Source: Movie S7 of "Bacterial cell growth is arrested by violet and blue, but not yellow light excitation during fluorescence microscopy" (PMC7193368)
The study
The authors expose live bacteria (Bacillus subtilis, Escherichia coli, Caulobacter crescentus) to the violet, blue or green light commonly used for fluorescence imaging, and follow their growth.

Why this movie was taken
It is one of three movies testing different doses of 405 nm (violet) laser light, as used in PALM, on B. subtilis. Exponentially growing cells lie on an agarose pad containing growth medium; the exact strain is not stated. Images are bright field, in grey, with no fluorescent marker described. Bright field images were taken every 5 min for 130 min; cells then received 15 s of continuous laser light (3% of a 50 mW laser, 70 µW at the image plane, about 7 W/cm2), marked by blue coloured frames, and bright field imaging continued. The blue marks the exposure and is not a cell signal. Single panel; printed clock 0 to 530 min; scale bar 5 µm; playback 6 frames per second. The match rests on file number and caption; the laser frames were not checked.

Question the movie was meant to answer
How do cell growth and appearance compare before and after the violet laser exposure?

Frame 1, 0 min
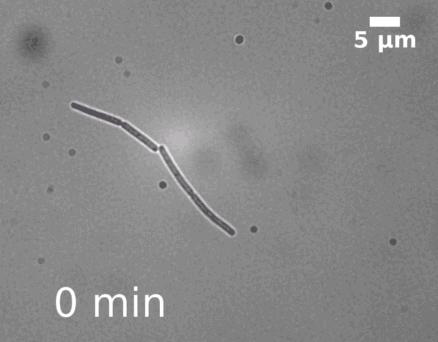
Bacillus subtilis grows as a rod by inserting new peptidoglycan along its side wall while turgor stretches the envelope, so each cell lengthens at nearly constant width. FtsZ-guided septa then split it at mid-cell. In exponential growth, autolysins often cut the shared septal wall late, so sisters stay joined end to end as chains. On this pad, the medium in the agarose should let a few founders build a microcolony, and their elongation over the first 130 min serves as the cells' own baseline. The 15 s violet pulse then tests whether light of this kind harms them. From other work, 405 nm light is thought to excite endogenous porphyrins and flavins, producing reactive oxygen species that damage DNA, proteins and membranes.

At the start, the founders form a chain about 34 µm long. One junction is nearly separated, with the two poles rounded and slightly offset, while another is a narrow constriction between rods of roughly 7 to 9 µm. The remaining 18 µm stretch probably holds several cells whose septa bright field does not resolve clearly. The rods are evenly dark and smooth-edged, as expected for intact, dense cytoplasm, with no sign of lysis. One frame cannot yet show growth.

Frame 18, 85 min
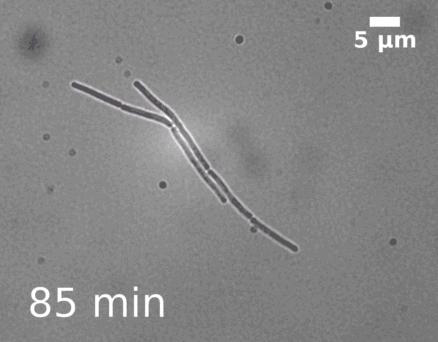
The founders have doubled their biomass, with total cell length rising from about 34 to 70 µm while width stays constant. Each of the three starting segments roughly doubles, so all are viable and growing at similar rates. Growth is slow at first and speeds up: the last 30 min imply a doubling time near an hour, against almost two hours in the first 30 min. The cells are probably recovering from transfer to the pad.

The offset junction noted at the start has come fully apart: by 15 min its two poles slide past each other, so elongating sisters end up side by side. The neighbouring junction instead stays linked and bends sharply, as expected when growth pushes against a still-attached septal wall. The long segment already narrows near its middle by about 10 to 15 min and shows a clear gap there by 25 min, probably a septum that was complete or nearly so at the start. Further constrictions appear at 65 to 85 min, including mid-length in the outermost rod, so division continues alongside growth. The violet pulse is still to come, so this is unperturbed baseline.

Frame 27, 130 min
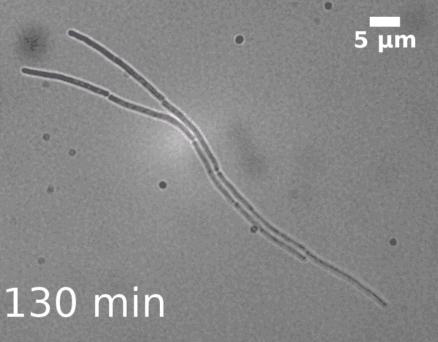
The chains are now growing steadily and near-exponentially: total cell length rises from about 70 to 128 µm in 45 min, a doubling time of roughly 50 min. The fitted pace is a little faster than before, which supports the earlier idea of recovery from transfer to the pad. Each major stretch lengthens about 1.8-fold, as expected if wall synthesis is spread through all the cells rather than confined to chain ends.

Division keeps pace without separating the sisters. The long rod at the free end of one chain gains a clear constriction near its middle by about 115 to 120 min, yet its halves stay linked. Because the cells remain attached, their growth adds up and drives the chain ends apart. The two chains slide along each other, and the sharp bend at the linked junction relaxes into a smooth curve.

The cells at one end look thinner and paler from about 110 min, but they keep elongating, so defocus is likelier than shrinkage. No lysis is visible before the pulse.

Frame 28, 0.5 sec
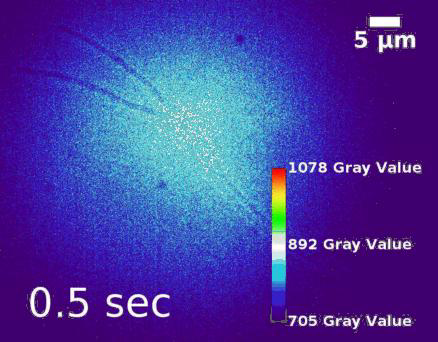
The violet pulse has just begun, and the chains receive it unevenly. Light is strongest near the fork where the two chains come to run side by side; it has roughly halved 15 µm away and is faint beyond 25 to 30 µm. Cells in that middle stretch therefore probably take the largest dose. Those at the outer ends take less, least of all at the far tip of the longer chain, some 45 to 50 µm from the beam centre. The false-coloured scale reports light at the camera, not a reporter in the cells, and so maps dose only roughly.

The cells have grown since the 130 min image, so the pulse did not follow it at once. The tips of the two diverging arms, visible as faint shadows, already lie about 1.8 and 0.9 µm beyond their 130 min positions, or some 4 to 5 min of growth at their previous pace. The cells were thus still elongating normally when the light came on.

No lysis is visible, which says little about damage: at a 50 min doubling time, total length would grow by only about 0.02 µm in half a second. Photochemistry is much faster, so porphyrins and flavins are probably already generating reactive oxygen species, unseen here. If harm follows local dose, middle cells should slow first; if the whole chain stalls, even the weaker light, or diffusible peroxide, may suffice.

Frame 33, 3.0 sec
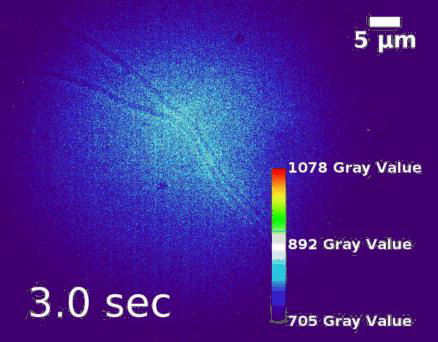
The cells hold still while the light around them fades, most clearly in the first second and more slowly after. This fits photobleaching: violet light probably excites fluorescent compounds in the medium, such as flavins, and destroys some of them. If so, reactive oxygen species could also form outside the cells, adding diffusible peroxide to any damage made within. A drop in laser output could also dim the field.

The cells themselves stay darker than the glow, in the paired middle stretch as well as in the diverging arms, with bright margins along and between them. That is the same dark-body, bright-rim pattern they make in bright field, so the rods are probably refracting light that comes from around or behind them. Any autofluorescence of the cells must be weak compared with the surrounding glow, and their porphyrins and flavins cannot be read from these frames.

No cell visibly moves or lyses. At the pre-pulse rate the chains would add only about 0.07 µm in total, so growth remains untested.

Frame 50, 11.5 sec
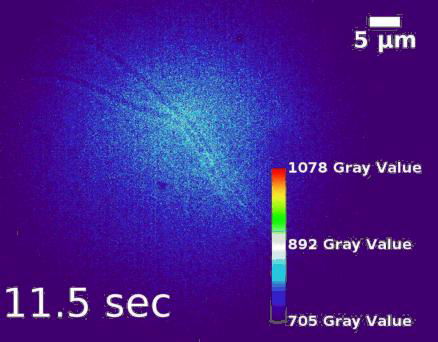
The cells show no visible response as the pulse continues; what changes is their accumulated dose. By 11.5 s they have received about three quarters of the planned exposure, nominally about 80 of 105 J/cm², with more than that average probably falling on the middle stretch. Both chains keep their paths, and their bodies stay dark between bright margins in the arms and the paired stretch alike, with no sign of lysis.

The surrounding glow now fades only slightly. If it is fluorescence from the medium, the easily bleached part probably went in the first seconds, leaving more stable compounds or a supply renewed by diffusion from unlit agarose. Light absorption, and perhaps peroxide formation, could therefore continue throughout the pulse.

At the pre-pulse rate, all the cells together would add only about 0.25 µm in these 8.5 s, too little to detect here. The stillness therefore fits both healthy and already arrested cells.

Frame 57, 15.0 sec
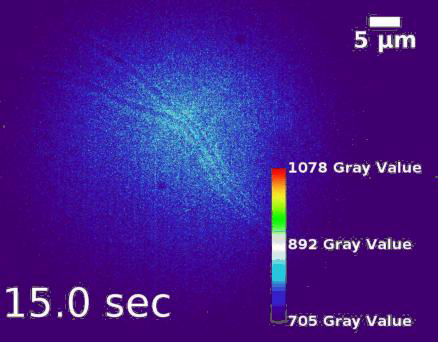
The cells reach the end of the pulse without visibly responding, having received the full nominal dose of about 105 J/cm². The chains keep their paths and show no sign of lysis, and the glow around them changes no more than its flicker. The rods remain dark bodies with bright margins to the end, so no rise in light from the cells themselves accompanies the exposure. At the pre-pulse rate all the cells together would add about 0.1 µm in these 3.5 s, so growth remains untested.

Direct photochemistry should stop when the light does, but damaged molecules and any peroxide would remain. In other work, *B. subtilis* answers peroxide through its PerR regulon and its vegetative catalase KatA (PMC3896406, PMC5406934), and DNA damage induces YneA, a small membrane protein that delays division while chromosomes are repaired (PMC6051672). Stalled lengthening would therefore point to broad damage, while elongation without new septa would suggest a division checkpoint.

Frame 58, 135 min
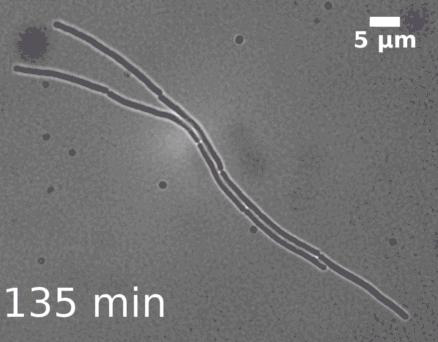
The cells come through the pulse intact and longer than at 130 min, but most of this gain was made before the light. Total chain length is now about 138 µm against about 128 µm; stretches between fixed junctions lengthen by 7 to 8%, which is what a 50 min doubling time predicts for 5 min. However, the arm tips had already advanced through most of that distance when the pulse began, so the pulse fell late in the interval. This image therefore shows the cells almost as the light left them and cannot tell whether growth stopped at once.

The rods keep their width and outline, without lysis or bulging, so the envelope has probably kept turgor so far. They look uniformly dark and smooth, but so does a blurred speck elsewhere in the field that was shaded before: the image is now clipped at its dark end. That smoothness therefore says nothing about the cytoplasm, and bright field would also miss oxidised proteins, damaged DNA or partial membrane leakage.

The chains stay linked at six clear junctions, with segments of 13 to 21 µm that probably hide unresolved septa. Their length is thus no evidence of a division block, which would need longer to show. Injury may also emerge later, as damaged enzymes or DNA limit synthesis.

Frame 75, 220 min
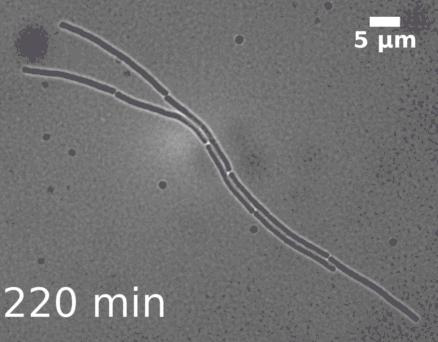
The cells stop growing almost as soon as the pulse is over, and they stay arrested for the rest of this interval. A 50 min doubling time would have added about 10 µm by 140 min, but the chains gain only about 1 µm. They creep up by about 2% in total until 150 to 160 min and then stop. By 220 min that rate would have taken them from about 138 to 450 µm, yet total length is still near 138 µm. Since the pulse fell shortly before the 135 min image, the arrest took no more than a few minutes.

Every segment stalls, including the outer ends, so even the weaker light sufficed, or damage spread through peroxide. Division halts visibly too, with the same six junctions and no new ones. Since elongation itself fails, this is not just a division checkpoint; energy supply, membrane function or biosynthesis is probably impaired.

The rods stay intact, without lysis. Both chains shift together by about 1 µm while specks in the light path stay put, so the apparent retreat of the diverging arms is mostly drift of the sample. The gaps between poles at several junctions do widen during the interval, most in the paired stretch. That may be a first sign of falling turgor, as stretched walls recoil from each other.

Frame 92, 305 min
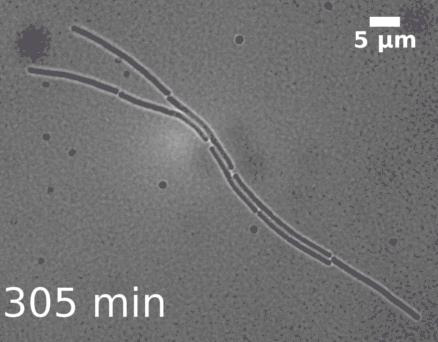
The cells have not resumed growth and now shrink: total length falls from about 137 to 131 µm, with no new septa. Individual segments shorten between their own junctions, so drift of the whole chain cannot explain it. Falling turgor is a likely cause, since a stretched wall recoils when internal pressure drops.

Two end segments shorten most, by roughly 8 to 10%, and they do so abruptly. The trailing arm of the longer chain loses about 1.4 µm at its tip between 265 and 275 min, while the junction at its other end does not move. The shorter chain's far end first forms a rounded knob about 1 µm long, set off by a pale constriction from about 285 to 295 min; by 300 min the knob is gone and the end is blunt. Such sudden losses fit single cells losing pressure one by one, probably as membranes fail. A small terminal compartment could instead have emptied or collapsed, since no outline remains beyond the new end. Most other segments shorten by only a few percent or stay within tracing error. The largest losses lie away from the beam centre, so they do not simply follow dose.

Several junction gaps widen as poles recoil. No cell swells or bursts visibly.

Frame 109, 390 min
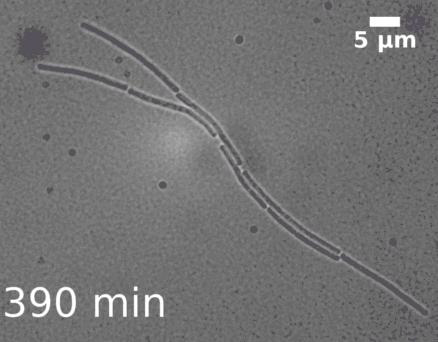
The cells remain arrested about 260 min after the pulse, more than five pre-pulse doubling times, and show no sign of recovery. Total length falls only slightly, from about 131 to 129 µm, with the same six junctions and no new septa. The earlier shrinkage has therefore largely run its course, as expected once turgor has dropped and most of the wall's elastic stretch is spent.

The small remaining losses, of a few percent at most, are clearest in the middle segments. Poles there draw apart, and the widest gap grows to roughly 2 µm. Both chains also move together by about 1.6 µm, which is drift of the sample and not recoil.

By 390 min, the inner segment of one arm looks mottled and several middle cells look paler, while the outer segments stay evenly dark. This may be cytoplasm clumping or thinning, but it is weak evidence of damage: the same stretches were already paler and more mottled at 130 min, before the light, and the even darkness of the outer cells is clipped in these images. In other work, violet light killed a Gram-positive bacterium without clear dye entry or lysis (PMC8005082), so leaking membranes are possible here but not required. The walls hold the rod shape, and no cell bursts.

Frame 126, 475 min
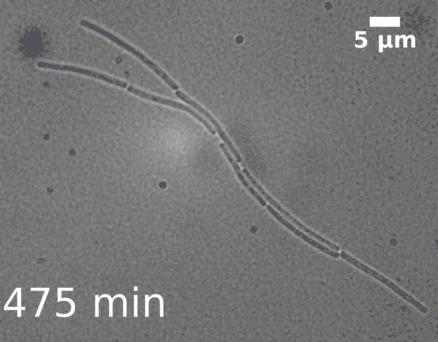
The cells stay arrested about 345 min after the pulse, nearly seven pre-pulse doubling times. Total length holds near 128 to 129 µm, individual segments change by about 1% or less, and the same six junctions remain. The widest gap is also steady at roughly 2.2 µm, so the recoil phase appears finished. The walls probably now rest near their unstretched length, held as rods by peptidoglycan that is neither visibly extended nor broken down.

Pale cross-bands show within one of the paired segments from about 395 min. Without any growth around them, they are more likely septa formed before the pulse and hidden until now than new divisions.

The outer segments, evenly dark at 390 min, become paler and grainy, clearest in the far end segment of the longer chain by 475 min. This could reflect clumping or slow loss of cytoplasm, now reaching cells that received less light. However, focus and overall brightness shift gradually, and the grain resembles what healthy cells in these chains showed at 130 min, so it may be returning visibility and not new damage. No cell bursts, and permanent death remains an inference.

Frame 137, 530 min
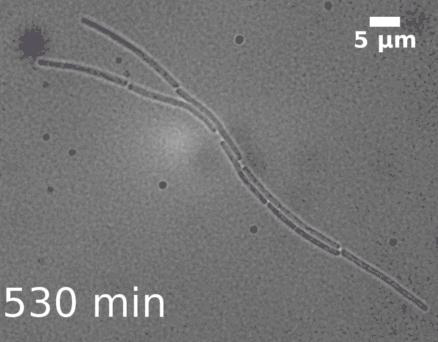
The cells end the movie still arrested, about 400 min after the pulse, or roughly eight pre-pulse doubling times. Total length stays near 128 µm, the widest gap holds at about 2.3 µm, and the same six junctions remain. Both chains shift together by about 0.4 µm, which is drift and not renewed growth or recoil. The paleness and graininess of the outer segments do not clearly progress, so ongoing loss of cytoplasm is not supported.

Before the pulse, these cells grew from 34 to 128 µm and kept dividing; afterwards they stalled within minutes, then shortened by about 7% without visibly bursting. The abrupt timing points to the light: gradual nutrient depletion is unlikely with only two chains in view. In a companion movie of the same study, *B. subtilis* given 15 s at a lower intensity, about 2 W/cm², kept growing for the 55 min followed, so switching to the laser and back does not by itself stop growth. Photooxidation probably disabled energy supply or biosynthesis throughout, while peptidoglycan kept the rods intact. Intact outlines therefore do not show health, although eight lost doublings still do not prove death.

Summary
*Bacillus subtilis* lengthens by inserting wall material along its sides under turgor and divides by septa, often leaving sisters linked in chains. Here one chain of about 34 µm recovered from transfer to the pad, came apart at one junction by 15 min, and grew as two sliding chains to about 70 µm at 85 min and 128 µm at 130 min, doubling roughly every 50 min near the end. Growth went on for about 4 min more before the 15 s violet pulse, as the arm tips had already advanced when the light came on. During the pulse the cells showed no visible response, as expected over so short a time. At 135 min they measured about 138 µm; by 140 min growth had almost ceased, and length was unchanged at 220 min with no new junctions. The cells shortened to about 131 µm by 305 min and 128 µm by 530 min, mostly in the first part of that period, probably as turgor fell and stretched walls recoiled. None visibly burst. Photooxidative damage is the likely cause, though the movie does not show the molecules hit.

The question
The movie answers clearly for growth and only weakly for appearance. Before the pulse (0 to 130 min), the cells lengthened nearly fourfold and kept forming septa. Afterwards (135 to 530 min), growth and visible division stopped within minutes and did not resume for about 400 min, roughly eight pre-pulse doublings. The rods kept their outline, shortened clearly by 305 min, and their junction gaps widened. Darkness and texture cannot be compared safely, because the images after the pulse are clipped at their dark end and focus changes; the later paleness and grain resemble the cells before the light. The abrupt timing implicates the light, and a companion movie shows cells still growing for 55 min after 15 s at about 2 W/cm². This movie itself has no unexposed control, covers only two chains from one founder chain, and cannot distinguish lasting arrest from death.

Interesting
First, cells at the chain ends arrested along with those in the beam centre, despite apparently weaker light. Either the lower dose already sufficed or peroxide spread. I am fairly sure of the arrest, but not of the reason. Exposing part of a chain, with and without catalase in the pad, would separate these.

Second, two end segments shortened by about 8 to 10% in sudden steps, at 265 to 275 min and at 295 to 300 min, long after arrest; one end first formed a small knob set off by a constriction. This could mean cells lose pressure, or end compartments empty, late and one by one. I am confident of the shortening, less of turgor loss. Propidium iodide, a membrane potential dye and osmotic shocks would test it.

Third, neighbouring segments in the paired stretch, similar at 130 min, differ at 530 min: one is pale, its partner still dark. At similar local dose, this suggests individual cells differ in damage or cytoplasmic loss. Confidence is low, since small height differences and the clipped dark end may contribute. Z-stacks, quantitative phase imaging and cytoplasmic GFP would test it.

